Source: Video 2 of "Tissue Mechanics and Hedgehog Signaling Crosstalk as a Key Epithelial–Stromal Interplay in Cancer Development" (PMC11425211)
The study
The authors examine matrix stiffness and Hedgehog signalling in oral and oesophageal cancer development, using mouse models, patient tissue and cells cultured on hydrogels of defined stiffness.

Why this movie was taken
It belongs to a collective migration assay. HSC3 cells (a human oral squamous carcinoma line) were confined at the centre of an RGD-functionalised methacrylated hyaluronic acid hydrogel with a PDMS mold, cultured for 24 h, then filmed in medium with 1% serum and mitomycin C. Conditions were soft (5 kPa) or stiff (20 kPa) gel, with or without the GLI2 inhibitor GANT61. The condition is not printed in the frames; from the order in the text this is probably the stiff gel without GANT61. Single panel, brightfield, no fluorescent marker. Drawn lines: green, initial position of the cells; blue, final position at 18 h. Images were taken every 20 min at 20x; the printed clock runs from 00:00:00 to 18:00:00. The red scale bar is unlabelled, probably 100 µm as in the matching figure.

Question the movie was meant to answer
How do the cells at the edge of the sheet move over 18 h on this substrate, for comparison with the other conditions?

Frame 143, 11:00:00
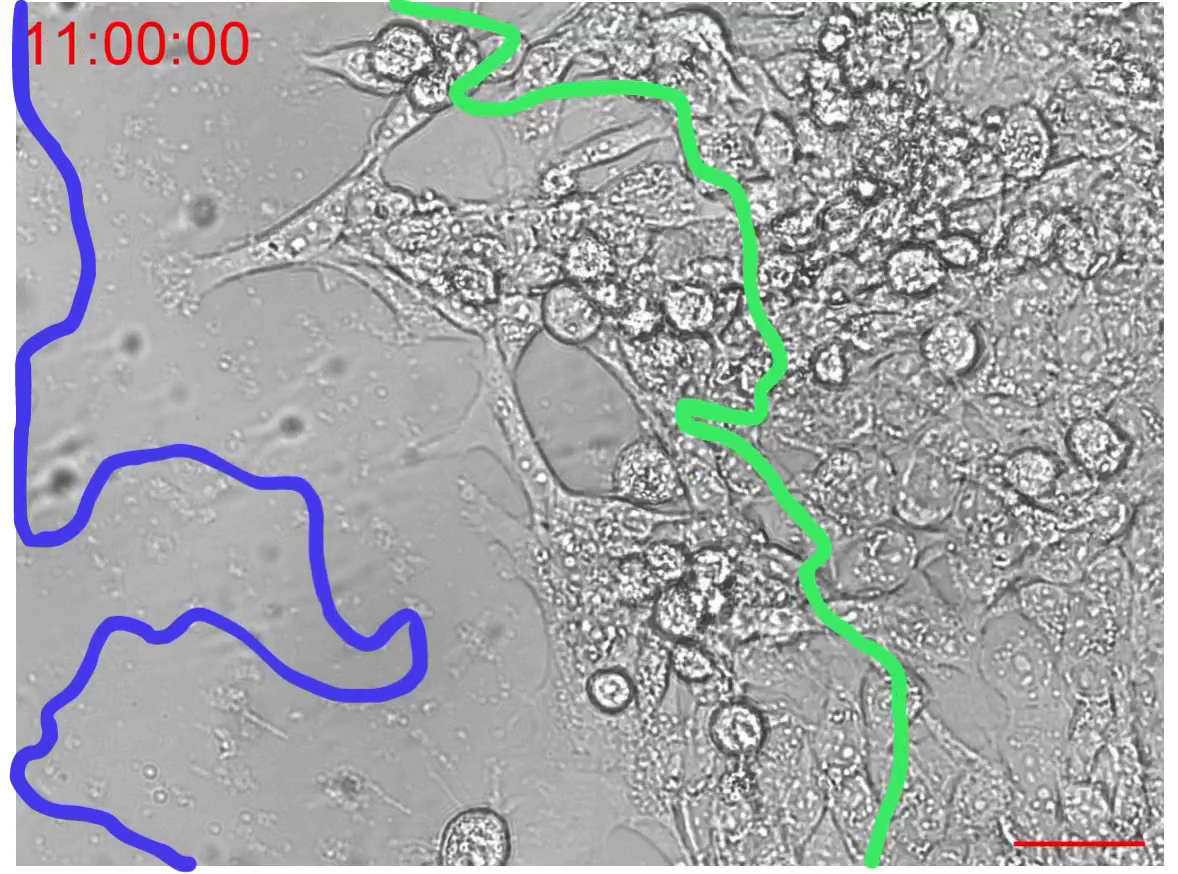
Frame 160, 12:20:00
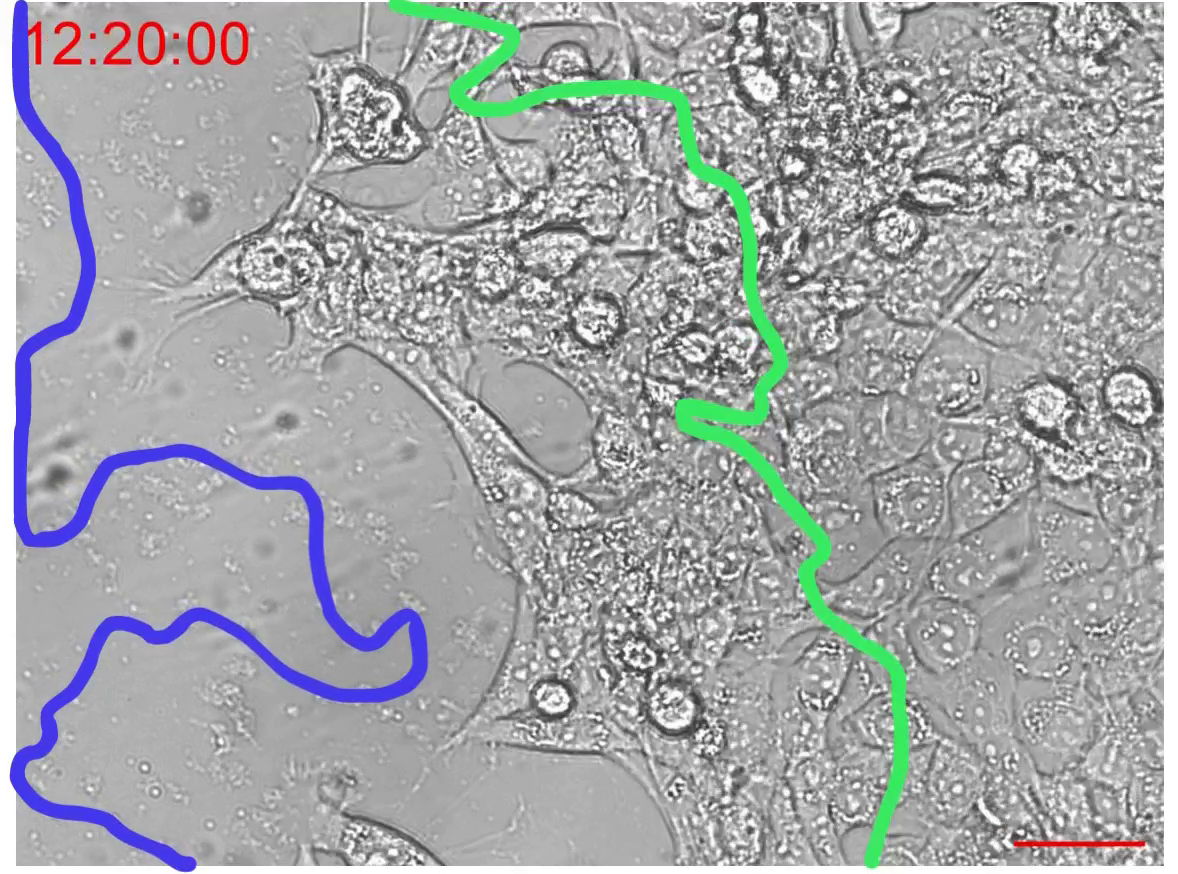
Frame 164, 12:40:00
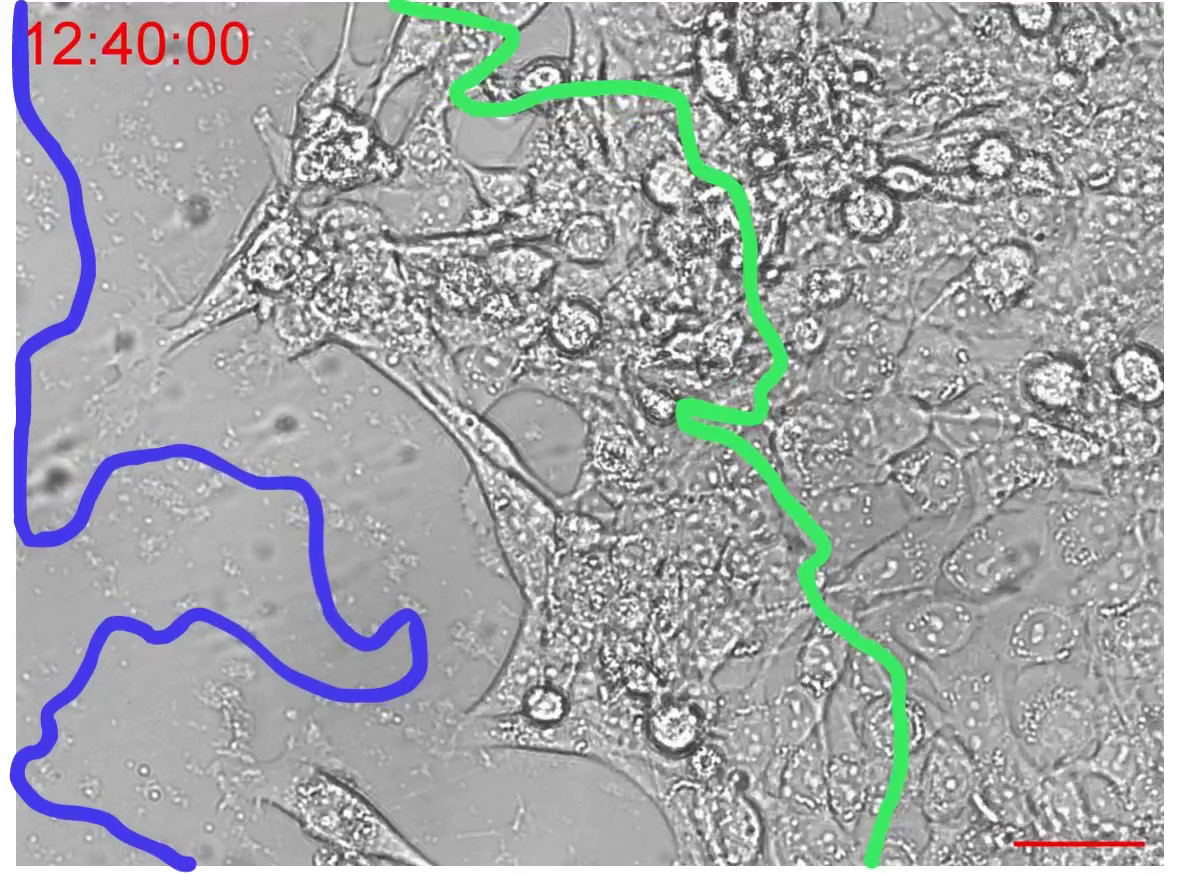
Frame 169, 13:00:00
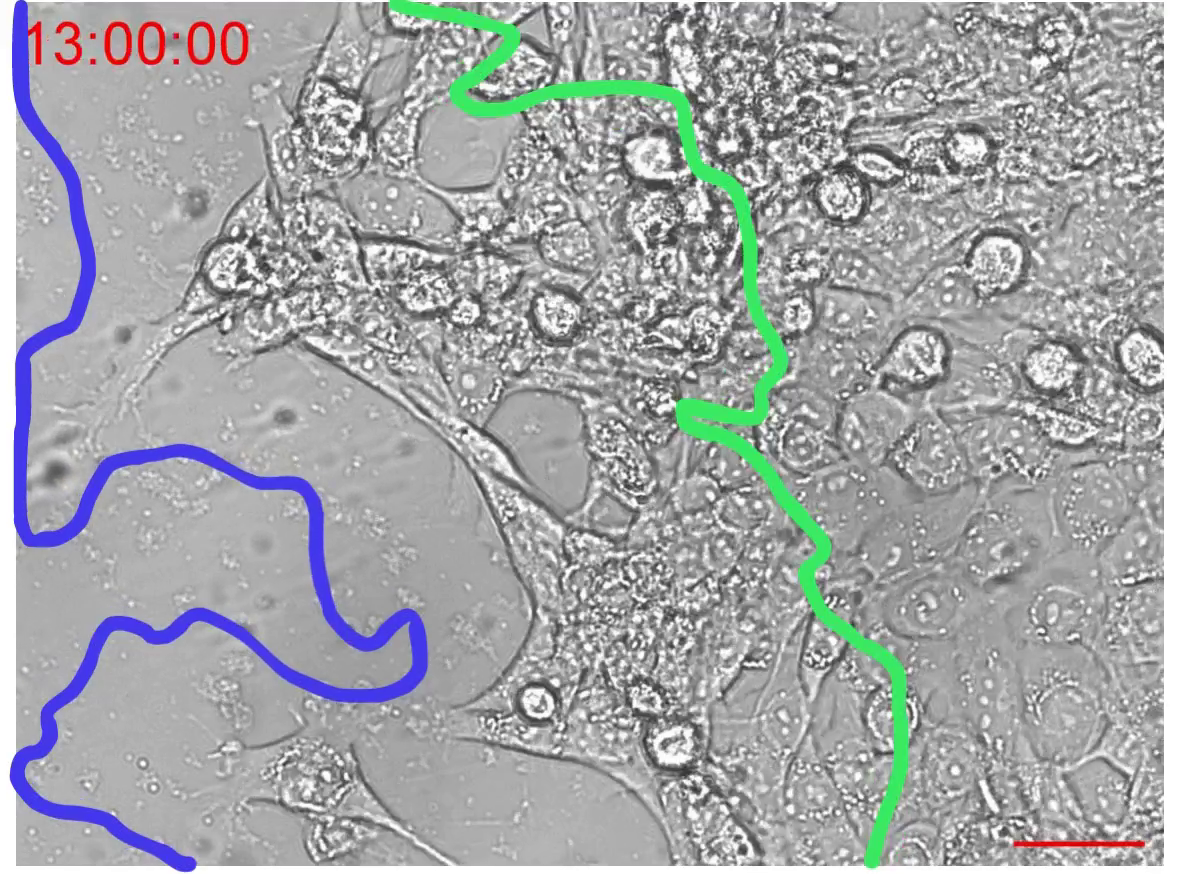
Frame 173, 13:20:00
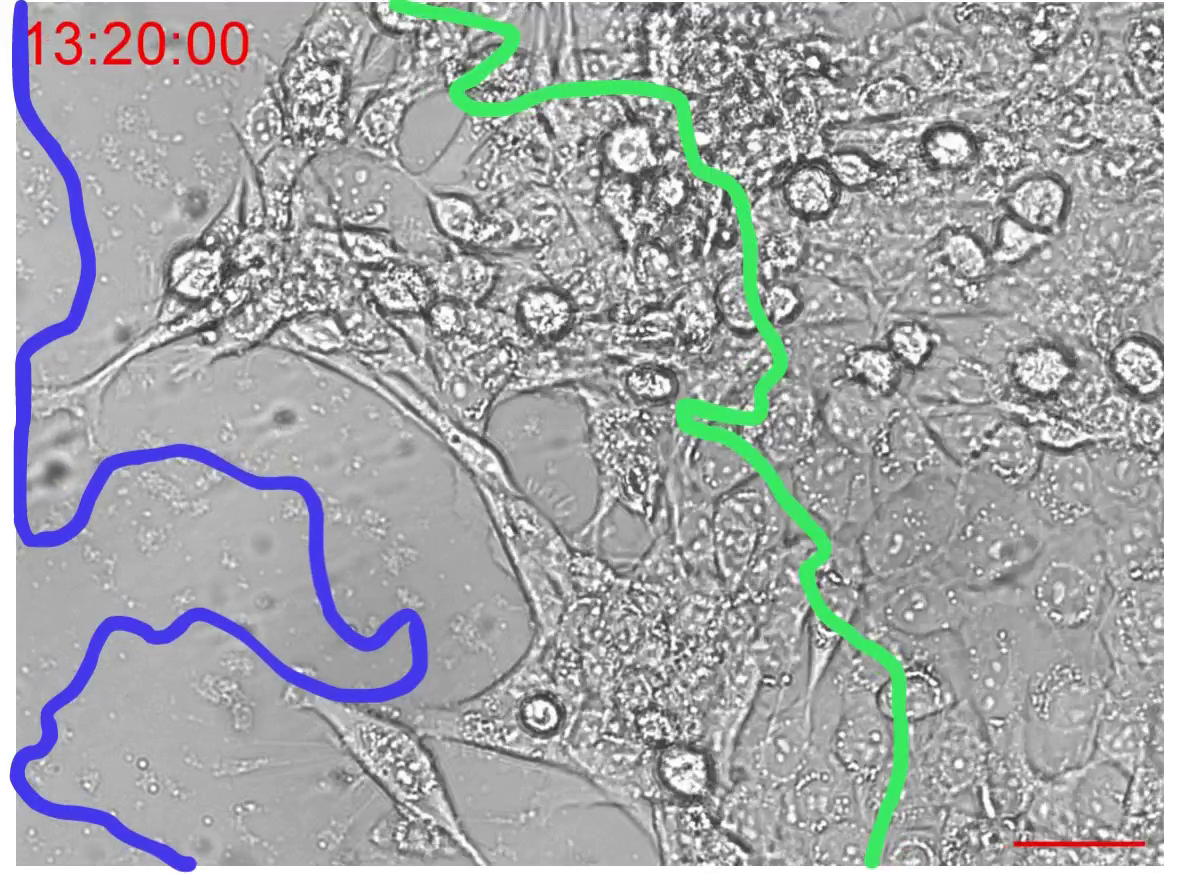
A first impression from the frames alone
Divisions cluster in space and time where the sheet has just been thinned. Seen: within a patch about one scale bar across, one round cell becomes lobed and flattens at 11:20 to 11:40, two cells become pairs at 13:20, and another splits at 14:00 to 14:20. All follow the departure of the heap and the flattening of this patch. Known: in other epithelia, stretch can push G2 cells into mitosis. Inference: stretch may release cells that had finished replication before mitomycin acted, which would give late divisions without a failed block. Chance, a shared cell-cycle phase or an incomplete block could look the same.

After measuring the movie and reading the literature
Four late divisions together; stretch trigger untested
Four of ten clear cell divisions in this film happened close together while a crowded part of the cancer-cell sheet was thinning, but one film cannot tell a stretch trigger from chance, and another patch that thinned similarly had no clear division for about six hours.

The tests that would decide this finding could not be run: nothing in brightfield shows cell-cycle phase, no perturbation of stretch exists, and the two other movies could not be scored. What follows concerns one field of one movie.

The four divisions are real. One cell rounds at 10:40 and is two lobes by 11:20; two become pairs at 13:20; a fourth, with a plate-like bar at 13:40, has cleaved at 14:00. Each gives daughters that flatten. They are 4 of 10 clear divisions in the movie, or 4 of 12 with two probable ones; of the other six, at least three are at or near the free edge.

The timing differs from the claim. Image contrast in the patch, high where cells pile up, holds at 43-46 until 11 h and falls to 34 at 14 h and 27 at 16 h. The first division precedes this fall, the next three happen during it, and none was seen once the patch was thinnest.

Is there a link to thinning? The evidence is mixed. For it, contrast had fallen beforehand at 6 of 7 clear division sites that stayed cell-covered (6 of 9 with probable ones), including two outside the cluster. Against it, tracked expansion of the tissue before division shows no general excess: the four cells lie at the 55th to 89th percentile over 4 h to 1 h, but others lie at the 28th and 4th, and the flow is noisy. A second interior patch lost 14.6 contrast units between 9 and 13 h and expanded, yet no clear division was seen there from about 10:00 to 16:20. Mitoses are also easier to see in flat sheet.

The grouping is weak. Close pairs exceed random placement (P=0.013), the cluster of four is marginal (P=0.062), both weaken with probable events added, and permuting times gives P=0.32. The windows were chosen afterwards.

The source paper plots only migration speed for this assay; figure 3 and the Methods do not mention divisions. About half of the cells on stiff gel took up EdU in a separate assay, so cells past S phase were probably present (inference). That crowding relief favours passage through S/G2/M is known (PMC11947467); strain alone left MDCK cells in S/G2 undivided (PMC5104517).

I conclude that the events are seen, the clustering is marginal and the cause is untested; residual division with chance grouping is likeliest. What remains is a caution: under mitomycin, cells still divided in this movie.

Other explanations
(1) Stretch or decompression releases stored G2 cells, about 15%. For: the texture falls above; four-cell log-area strain from -4 to -1 h of 0.40, 0.38, 0.50, 0.13 (89th, 78th, 83rd, 55th percentile), C3 at the 95th percentile over the 3 h window, C8 (83rd) and C10 (78th) over 4 h; fixed-patch expansion 0.24 and 0.40 per 2 h at 11-13 and 13-15 h, partly from the daughters flattening. Against: the four share one patch and are not independent; C2 is at the 46th percentile over 2 h; C7 (28th) and C12 (4th) divided without expansion, C39 after compression (5th, 2 h window); the second patch expanded without dividing. Flow error is 4-5 px per 12-18 px step; the synthetic 10% dilation check (0.199 for 0.20) was made at a finer setting than the flow used.
(2) Visibility bias: mitoses are easier to see in flat sheet than in the heap, which would also make sites look thinned. Likely contributor, not exclusive. Against: limiting the null to flat area leaves P at 0.017.
(3) Shared cycle phase or sister cells, about 10%: untested, no lineage could be followed through the heap.
(4) Incomplete mitomycin block, about 10% as the main cause: mitomycin was in the medium from the start, so either the block leaked or these cells had already replicated; untested.
(5) Artefact, under 1%: rejected for the four, since each gives two daughters that flatten.

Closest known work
Nearest, opened: PMC11947467, a model fitted to FUCCI data of epithelial expansion, in which division from S/G2/M is slowed by crowding; it cites Donker et al. for a density-sensed G2 checkpoint. Same: relief of crowding favours division. Differs: whole-tissue statistics, no carcinoma heap and no mitomycin.
PMC5104517, opened: strained MDCK cells accumulate in S/G2 but do not divide without added Wnt/beta-catenin activity, which speaks against strain alone.
PMC10530101 (abstract only): stretch promotes mitosis through Piezo1 and ERK. PMC12571905 (abstract only): stretch promotes division, crowding extrusion. The original stretch/Piezo1 report was not found and an id tried from memory was not in the collection.
Left as new: only an uncontrolled example, four divisions in one thinning patch of an HSC3 sheet under mitomycin; no paper on that was found.

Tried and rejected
The first close-up covered the wrong, lower patch; it showed no clear division in the claimed window and became the counterexample. Of 30 candidate sites, many were rejected because the cell stayed round for an hour or more or gave no two daughters (C15, C26, C40), and C13, C14, C16 stayed ambiguous. A permutation script gave no output (replaced by 18); a flow run stopped early (replaced by 19). Scoring the other two movies failed for lack of pictures. The census was by eye, by one observer who knew the hypothesis. An earlier draft called the lower patch the stronger thinner and the stretch reading unsupported; both were too strong on my own numbers and are corrected.

